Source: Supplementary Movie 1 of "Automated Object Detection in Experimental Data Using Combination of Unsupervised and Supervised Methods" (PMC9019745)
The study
The authors test computer methods for separating heart tissue from noisy background in fluorescence movies. Each pixel is classed as heart or background from how its signal changes over time. In the combined method, k-means clustering picks training pixels and a support vector machine then classifies all pixels.

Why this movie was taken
It is a test of the combined method on a moving object; the tissue is rotated 180 degrees over 1 s. The paper does not say whether the tissue or the recorded images were turned. One panel, 100 x 100 pixels, one heart near the centre. The heart (species not stated) is loaded with RH237, a dye whose fluorescence changes with membrane potential. Grey is the recorded image; flat red is a computer overlay on pixels classed as background, not a stain. Each mask uses a window of 32 frames (n = 32). The heart recordings were made at 1 kHz (1,024 frames). No clock or scale bar; the file repeats frames (1,008).

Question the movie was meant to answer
How does the computed mask relate to the tissue edge while the tissue rotates?

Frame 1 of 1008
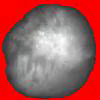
The heart's surface muscle cells carry RH237 in their membranes and are normally coupled by gap junctions, so an action potential spreads from cell to cell as a wave. Ion currents depolarise and then repolarise each membrane, and RH237 reports this as a small fractional change in fluorescence over time. Background has no excitable membrane, so it should lack that signal apart from noise and scattered light. The classifier exploits this difference, and the experiment probes whether it still works when rotation also changes the signal at a pixel. At 180 degrees per second and 1 kHz, a 32-frame window spans about 6 degrees of turn, so pixels near protruding or flattened parts of the margin could switch between tissue and background within one window.

At the start, the heart is a single, nearly round body with a shoulder along one flank, and the mask follows its outline closely, retaining even the dim rim. The bright centre and patchy, streaked surface probably reflect uneven dye loading, illumination, curvature and underlying muscle or vessels. Resting brightness cannot be read as voltage, so this single frame does not show whether the tissue is depolarised or resting, and neither contraction nor rotation can be judged yet.

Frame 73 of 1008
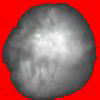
The heart is turning as a nearly rigid body: its surface landmarks swing counterclockwise together by nearly 13 degrees at a steady pace, and the spacing between the bright patches and the streaks in the muscle does not change. That fits about 72 ms at the stated rate of turn and gives no sign of a beat, whose shortening would distort the pattern. Rotation changes brightness at fixed pixels far more than RH237's small voltage response does. Because the turn is rigid, though, the same spot of muscle can be followed around, and once it is, no patch brightens or dims abruptly relative to its neighbours. No activation front is therefore crossing the surface; the cells are probably at rest between beats.

The mask turns with the tissue, and the shoulder notch keeps pace with the surface. On the advancing side of the flank bulge, a ragged, dark ledge about a pixel wide is kept as heart. Those pixels may see both background and tissue within one 32-frame window, but a thin dim rim stepped by the coarse pixel grid would look the same. Late in the interval the tissue below the streaks begins to meet the limit of the recorded field, so its true margin there is lost.

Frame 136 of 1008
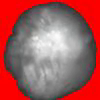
The heart is activated during this interval. Following each spot of muscle around with the turn, RH237 brightness rises abruptly by about 3 to 4%, first at roughly 95 ms in the streaked flank beside the dark lobe. The rise spreads over about half of the surface by 110 ms, passes the bright centre, and reaches the far flank by about 128 ms. A sharp front moving this way is what an action potential passing from cell to cell through gap junctions should produce. I read the rise as depolarisation because it is abrupt, but the sign is inferred: RH237 voltage signals are often inverted for analysis (PMC8586513). Each image seems scaled to its brightest spot, so the far flank appears to dip 2 to 3% while it waits for its own upstroke, and the shared plateau cannot be seen.

The muscle meanwhile swings another 11 degrees counterclockwise without measurable shortening, so the front is electrical rather than a movement effect.

The mask does not respond to the wave; its outline stays within about a pixel of the same line on the tissue. The ragged ledge on the flank bulge lags the landmarks and is gone by the end, leaving a smooth margin. It is only a pixel-wide step, so edge mixing and the stepping of a dim rim by the pixel grid are both possible.

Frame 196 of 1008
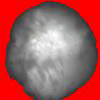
The heart is still turning as a single body: its bright patches swing roughly another 11 degrees counterclockwise, as expected for about 60 ms, and the muscle streaks below keep their arrangement. With the turn removed, no new front crosses the surface after the wave of the last interval. That is what a plateau shared by all the cells would look like when every image is scaled to its brightest spot, although rest would look the same. No shortening follows the wave, so contraction was probably blocked.

The flank bulge passes its widest reach and swings downward, and the mask follows: background reclaims a thin strip on that flank, while the opposite margin edges slightly outward. Both shoulders of the bulge keep pace with the surface. On its leading shoulder, a small ragged, dark step re-emerges midway through the interval and persists. It could be mixed tissue and background within the 32-frame windows, or dim rim muscle stepped by the pixel grid. The lowest tissue, below the streaks, remains cut off by the limit of the recorded field, so mask accuracy cannot be judged there.

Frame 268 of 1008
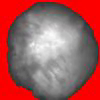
The heart muscle continues to turn as one body: its bright patches and the streaked muscle below swing counterclockwise by nearly 13 degrees, as expected for roughly 72 ms, with no change in their spacing. No new front crosses the muscle. Near the end, however, the streaked flank fades gradually, by just under 1% relative to the rest. This is the region the earlier wave reached first, about 150 ms before, so it may be repolarising ahead of the rest. The change is small and slow enough that this is only a guess.

The mask keeps pace with the margin. As the flank bulge swings down and away, background reclaims about two pixels along that side, while the bulge's trailing shoulder blends into a nearly straight edge. The concave notch beyond its leading shoulder rotates with the streaks beside it.

The dark corner on that leading shoulder moves with the surface too, which favours real dim rim muscle there. Its ragged tip varies by about a pixel as it advances, which the pixel grid or mixed 32-frame windows could cause. The lowest tissue remains cut off by the recorded field, leaving that edge untestable.

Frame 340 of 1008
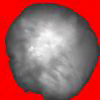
The heart muscle is still turning as one body: the bright patches, pale streaks and flank notch swing counterclockwise together by nearly 13 degrees, as expected for 72 ms. Their arrangement shows no shortening, and with the turn removed no activation front crosses the surface. The streaked flank's slight fading ends and its brightness returns to its usual level relative to the rest, as expected if the cells are now resting together, though that is a guess.

The mask keeps pace around most of the margin. Background replaces several pixels where the lower flank withdraws, while the upper part of that flank advances outward by about two. A small indentation between them travels down with the muscle, so it is probably a real groove. The leading shoulder's dark corner also turns with the streaks, further favouring dim rim muscle, although its frayed tip varies.

On the opposite flank, the heart class reaches the limit of the field partway through, then widens into a dark, squared-off patch. The part of the rim arriving there already stood out as a low swelling of the margin, and it keeps the same distance from the centre of rotation. The patch is therefore probably that dim rim cut square by the field, rather than a false extension of the mask.

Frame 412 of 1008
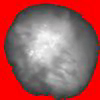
A second activation wave starts late in this interval, about 300 ms after the first. With the turn removed, RH237 brightness rises abruptly by about 4% in the streaked flank beside the dark lobe at about 395 ms. The front covers nearly half of the surface by the end, having just reached the bright centre. The same starting flank and direction point to one stable source or pacing site, repeating at about 200 per minute. Meanwhile the muscle swings nearly 13 degrees counterclockwise with no change in the spacing of its landmarks, so no contraction accompanies the wave.

The flank groove travels with the muscle and persists, further supporting a real groove in the tissue. The mask follows it: tissue above advances by a pixel or two while background reclaims ground below. The dark leading corner also keeps turning with the streaks. The wave itself does not shift the outline.

On the opposite flank, the squared-off dark patch shrinks almost in place. The field limit cuts the dim rim there, so the patch would narrow in this way as the swelling slides past. The lowest tissue also draws away from the limit of the field, exposing most of that margin; the thin stubs left at the limit are probably the last of the streaked corner still grazing it.

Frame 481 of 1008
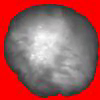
The second activation wave finishes crossing the heart in the first 18 ms or so. As the front passes the bright centre, the early-activated muscle drops back by 3 to 4% relative to that reference and the far flank looks 2 to 3% dim. The far flank then recovers by about 430 ms as its own cells depolarise. The wave thus takes roughly 35 ms to cross the visible surface. The bright patches and streaks swing counterclockwise by about 12 degrees, as expected for 69 ms. Their spacing holds, so no contraction follows the wave.

The flank groove travels with the muscle through the same angle and keeps its stepped shape, so the mask is following a real groove: tissue above it advances while background reclaims ground below. The notch between the dark lobe and the streaked muscle also turns with its neighbours.

The remnant on the opposite flank and the stubs beneath the lowest tissue vanish early, as the outermost rim turns clear of the field limits. A new one-pixel ledge appears on the dark lobe where it swings into background. Mixed 32-frame windows, dim rim muscle or the pixel grid could each make a step this small.

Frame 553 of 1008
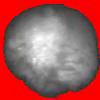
The heart has now turned more than a quarter of the way round and still moves as one body, with bright surface spots and the flank groove swinging counterclockwise by nearly 13 degrees, as expected for 72 ms. The streaked muscle keeps its layout, so nothing suggests shortening, and no new front crosses it. Late on, the streaked flank again fades by just under 1%, about 140 ms after the second wave reached it. A fading at a similar delay followed the first wave, which strengthens the guess that this first-activated region also repolarises early.

The mask again follows real contours: the groove travels with the muscle, and the notch between the dark lobe and the streaked muscle moves with it. Its changing look, a shallow step by the end, is within the outline's one-pixel scatter. Background replaces the trailing side of that notch, while the lobe's earlier ledge merges into its rounded tip.

The flank beside the streaks edges outward, and late in the interval a dark, patchy cluster is kept as heart between it and the limit of the field. This is the same corner that was cut off at the previous limit, a quarter-turn earlier. The cluster is therefore probably the real dim rim arriving, broken up by the pixel grid.

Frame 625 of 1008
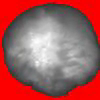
The heart muscle is still turning as one body: the bright spots, the mark near the far flank and the streaks swing counterclockwise by nearly 13 degrees, as expected for 72 ms. The streaks keep their spacing, so there is no sign of contraction. With the turn removed, no RH237 front crosses the surface, and the streaked flank's slight fading ends. The muscle is probably between beats.

The patchy cluster beside the streaked muscle fills in early as a continuous dark rim, then persists and shades smoothly into the tissue, as the real dim corner should. That margin now meets the limit of the field and cannot be tested.

Elsewhere the mask follows the contour. The flank groove and the notch beside the dark lobe both travel with the muscle, and background reclaims ground below the streaks as the opposite flank advances by about two pixels. The lobe's leading corner gains a small step. A similar step sat on this corner a quarter-turn earlier, when the muscle met the square pixel grid at the same angle. Its return favours stepping of a real edge by the grid over a chance error within a 32-frame window.

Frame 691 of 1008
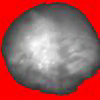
The heart keeps turning as one body: the mark near the far flank, the bright spots and the muscle streaks all swing counterclockwise by about 12 degrees, as expected for 66 ms. The streaks hold their layout, so no contraction shows. The realigned RH237 brightness also stays steady across the surface, with no clear front before the interval ends, as expected late in a 300 ms cycle.

The mask turns at the same rate, carrying the flank groove, the dark lobe and the notch beside it. Background takes over below the streaks as that flank withdraws, and the lobe advances with a frayed tip that varies by about a pixel before settling into a blunt corner. A mask trailing the muscle by half a window, about 3 degrees, should leave too much dark background on withdrawing margins and cut into brighter muscle on advancing ones. The two kinds of margin are equally dim just inside the mask, so a constant lag of even a degree or so is unlikely, if the rim is similar all round.

The dark rim beside the streaks persists and spreads along the limit of the field, further supporting real tissue there.

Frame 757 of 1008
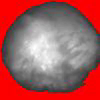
A third activation wave crosses the heart in the first 40 ms. With the turn removed, RH237 brightness rises by about 4% in the streaked flank from about 695 ms and the rise spreads over half of the surface by 709 ms. It then passes the bright centre and reaches the far flank by about 729 ms. The start, direction and crossing time repeat the earlier waves, so the rhythm holds at one beat per 300 ms. The bright spots, the mark near the far flank and the streaks swing counterclockwise by about 12 degrees, close to the 11.6 expected for 66 ms, without shortening.

The mask ignores the wave and carries the dark lobe several pixels into former background. The notch between lobe and streaked muscle moves with it, as does the groove along the lobe's trailing side, which matches a real contour being tracked. Only at the end does a small frayed cluster appear on the lobe's leading corner. A similar fraying appeared here a quarter-turn earlier, which again favours a real edge stepped by the pixel grid.

The dark rim beside the streaks shifts along the limit of the field in the direction of rotation: it gains ground ahead and background reclaims ground behind. A fixed border error should not move this way, so real rim tissue is likely, although its outer margin is out of view.

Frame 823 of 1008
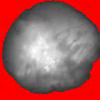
The heart still turns as one body: the bright spots and the mark near the far flank swing counterclockwise by about 12 degrees, as expected for 66 ms. The streaked muscle turns with them without visible shortening. With the turn removed, no new RH237 front crosses the surface after the third wave. The cells probably share the same plateau for most of this time, which the scaling of each image would hide.

The notch between the dark lobe and the streaked muscle travels at the same rate and looks sharper by the end, though the change in depth is less than a pixel and so is no change of tissue shape. The frayed cluster on the lobe's leading corner first fills in as a dark ledge, then merges with the arriving lobe, leaving a blunt corner. Dim rim muscle stepped by the pixel grid would do this; slightly early pick-up by 32-frame windows that include the approaching rim is the alternative.

At the limit of the field, background reclaims ground behind the streaked flank. Ahead of it, the margin advances and smooths into the dark rim, again behaving like moving tissue.

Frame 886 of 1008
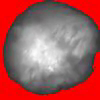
The heart muscle keeps turning as one body, now about 155 degrees in all: the bright spots and the mark near the far flank swing counterclockwise by about 11 degrees, as expected for 63 ms. The streaks keep their layout, so no contraction shows. No new front crosses the surface, but the streaked flank fades by just under 1% relative to the rest around 850 ms, about 150 ms after the third wave reached it. A fading at this delay has now followed all three waves, so early repolarisation of this region is a reasonable, still tentative reading.

The dark lobe swings out by about three pixels, and the mask follows at the same rate. Its leading corner is ragged midway, then rounds off, with a stray pixel left just outside. A stray pixel sat off the same corner a quarter-turn earlier, so a dim tip stepped by the pixel grid is likely. The groove behind the lobe and the notch ahead of it also travel with the muscle. Background reclaims a pixel or two along the opposite flank and more behind the dark rim beside the streaks, where the notch becomes a squared step.

A small dark patch joins the heart class where the upper margin meets the limit of the field. The part of the rim arriving there is the low swelling that was cut square at the previous limit, so this is probably real tissue again.

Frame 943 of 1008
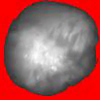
The heart muscle keeps turning as one body, now about 166 degrees in all: the bright spots near its centre and flank swing counterclockwise by about 10 degrees, as expected for 57 ms. The streaks keep their layout, so no contraction shows. Realigned RH237 brightness is steady, the fading in the streaked flank is over, and no front crosses, so the muscle is probably resting before its next beat.

The groove behind the dark lobe travels with the muscle, and the mask's cut into it persists, as expected of a real contour. The lobe itself advances a pixel or two, with stray pixels still just outside it, either a dim tip or mixed 32-frame windows.

Beside the streaks, the dark rim shrinks mainly from its trailing end, while its leading end barely moves, and the margin finally leaves the limit of the field. A corner reaching past that limit would retreat in this way as it turns clear, so real rim tissue remains the best reading. The small patch at the upper margin also fades nearly in place, as it would if the swelling of the rim slid past the limit. On the opposite flank, a ragged step shows more plainly where the dark-edged surface advances.

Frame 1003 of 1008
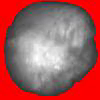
A fourth activation wave begins about 10 ms before the interval ends. With the turn removed, RH237 brightness rises by about 4% in the streaked flank from about 993 ms and the rise covers over a third of the surface by 1003 ms, with the far flank still unchanged. Its timing, 300 ms after the third wave, and its starting region keep the rhythm regular; a refresh of the compressed images at 1001 ms makes its exact pace here uncertain. The muscle has turned about 176 degrees in all, another 10 to 11 in this interval, and the streaks keep their layout, so no contraction shows.

The stray pixels beside the dark lobe persist until the lobe reaches and absorbs them, so they were either its dim tip or slightly early pick-up. Ahead of the lobe, background reclaims ground beside the streaks. The groove behind it turns with the muscle. The opposite flank's ragged step travels with the surface and sharpens, making it more likely a real shoulder than an edge error.

Overall, the mask rotates with the tissue, and wherever the margin lies within the field it stays within about a pixel of one fixed outline on the muscle, with or without a wave passing. The opaque overlay would hide any rim muscle wrongly rejected, so the movie tests false background less well than false heart.

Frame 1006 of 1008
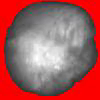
The fourth activation wave is still spreading: with the turn removed, the brightened region in and around the streaked flank grows slightly, to about two fifths of the surface, while the far flank has not yet changed. Three milliseconds of turning should carry the muscle only 0.5 degrees, less than half a pixel at the rim, and the bright spots and streaks look unmoved. The wave is therefore caught partway across, before it has passed the bright centre.

The mask changes in a single update, on the dark-edged shoulder opposite the lobe. Background takes a pixel or so at the shoulder's corner, and the abrupt step becomes a slope. That is the direction expected as this flank swings downward, but one pixel is also what a borderline classification could produce. The sharpening I noted last time therefore should not be read as tissue shape. A real shoulder remains likely, because it travelled with the surface earlier, but its exact corner is uncertain by about a pixel.

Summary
Heart muscle cells are normally coupled by gap junctions, so an action potential spreads between them as a wave, which RH237 reports as a small fluorescence change. Four such waves are visible once the turn is removed, starting near 95, 395, 695 and 993 ms: one per 300 ms, about 200 per minute. Each begins in the streaked flank beside the dark lobe, where brightness rises 3 to 4%, passes the bright centre about 17 ms later and reaches the far flank by about 35 ms; the movie ends with the fourth partway across. I infer from the sharp rise that brightening means depolarisation. Each image seems scaled to its brightest spot, so the shared plateau is hidden. The streaked flank fades by just under 1% about 150 ms after each completed wave, perhaps repolarising first.

The heart turns counterclockwise as one body, 0.176 degrees per ms (180 degrees in 1,024 ms): about 47 degrees by 0.27 s, 97 by 0.55 s, 144 by 0.82 s and 177 at the end. Patches, streaks, lobe and grooves keep their layout, and no contraction is measurable. The streaked corner meets the limits of the field from before 0.06 s to 0.43 s and from 0.54 to 0.93 s. A lower swelling of the rim does so at 0.30 to 0.44 s and 0.83 to 0.94 s.

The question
Largely answered. Where the margin lies within the field, the mask keeps to one outline on the tissue, nearly always within a pixel, throughout the turn. It has no measurable angular lag: advancing and withdrawing margins are equally dim just inside the mask, whereas a 2-degree offset would make them clearly unequal. Waves do not shift it, and it holds in 32-frame windows without a front, so the classifier probably does not depend on the upstroke alone. Ragged ledges and stray pixels tend to return a quarter-turn later, when the tissue meets the square grid at the same angle, so many are probably a real edge stepped by pixels rather than temporary mixing of tissue and background. The large dark, squared patches are rim cut off by the field. The notch beside the streaks varies in depth by only about a pixel. Hidden rejected muscle, a uniform widening of the mask and margins beyond the field cannot be tested without an independent outline.

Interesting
First, the heart is electrically active yet does not visibly shorten: after each wave no surface patch moves by more than about a third of a pixel. Contraction was probably blocked, as is common in optical mapping (PMC10952556), though the drug protocol is not given. High confidence in the waves, moderate in the cause. An electrocardiogram, a pacing record and the protocol would tell.

Second, the recorded images were very probably rotated rather than the tissue. Shading turns with the muscle exactly about the field centre. The companion movie, in which the tissue shrinks instead, starts from the same view and carries the waves at the same times, so both come from one recording. High confidence. Its raw, unrotated frames would settle it.

Third, the repeated start in the streaked flank could be a pacing electrode, a natural breakthrough or a wave arriving from out of view; the rhythm's regularity suits pacing. The streaks could be muscle bundles or vessels, and the lobe an atrial appendage or another region. Low confidence. Pacing from other sites, histology and activation maps of the unrotated, unscaled frames could separate these.

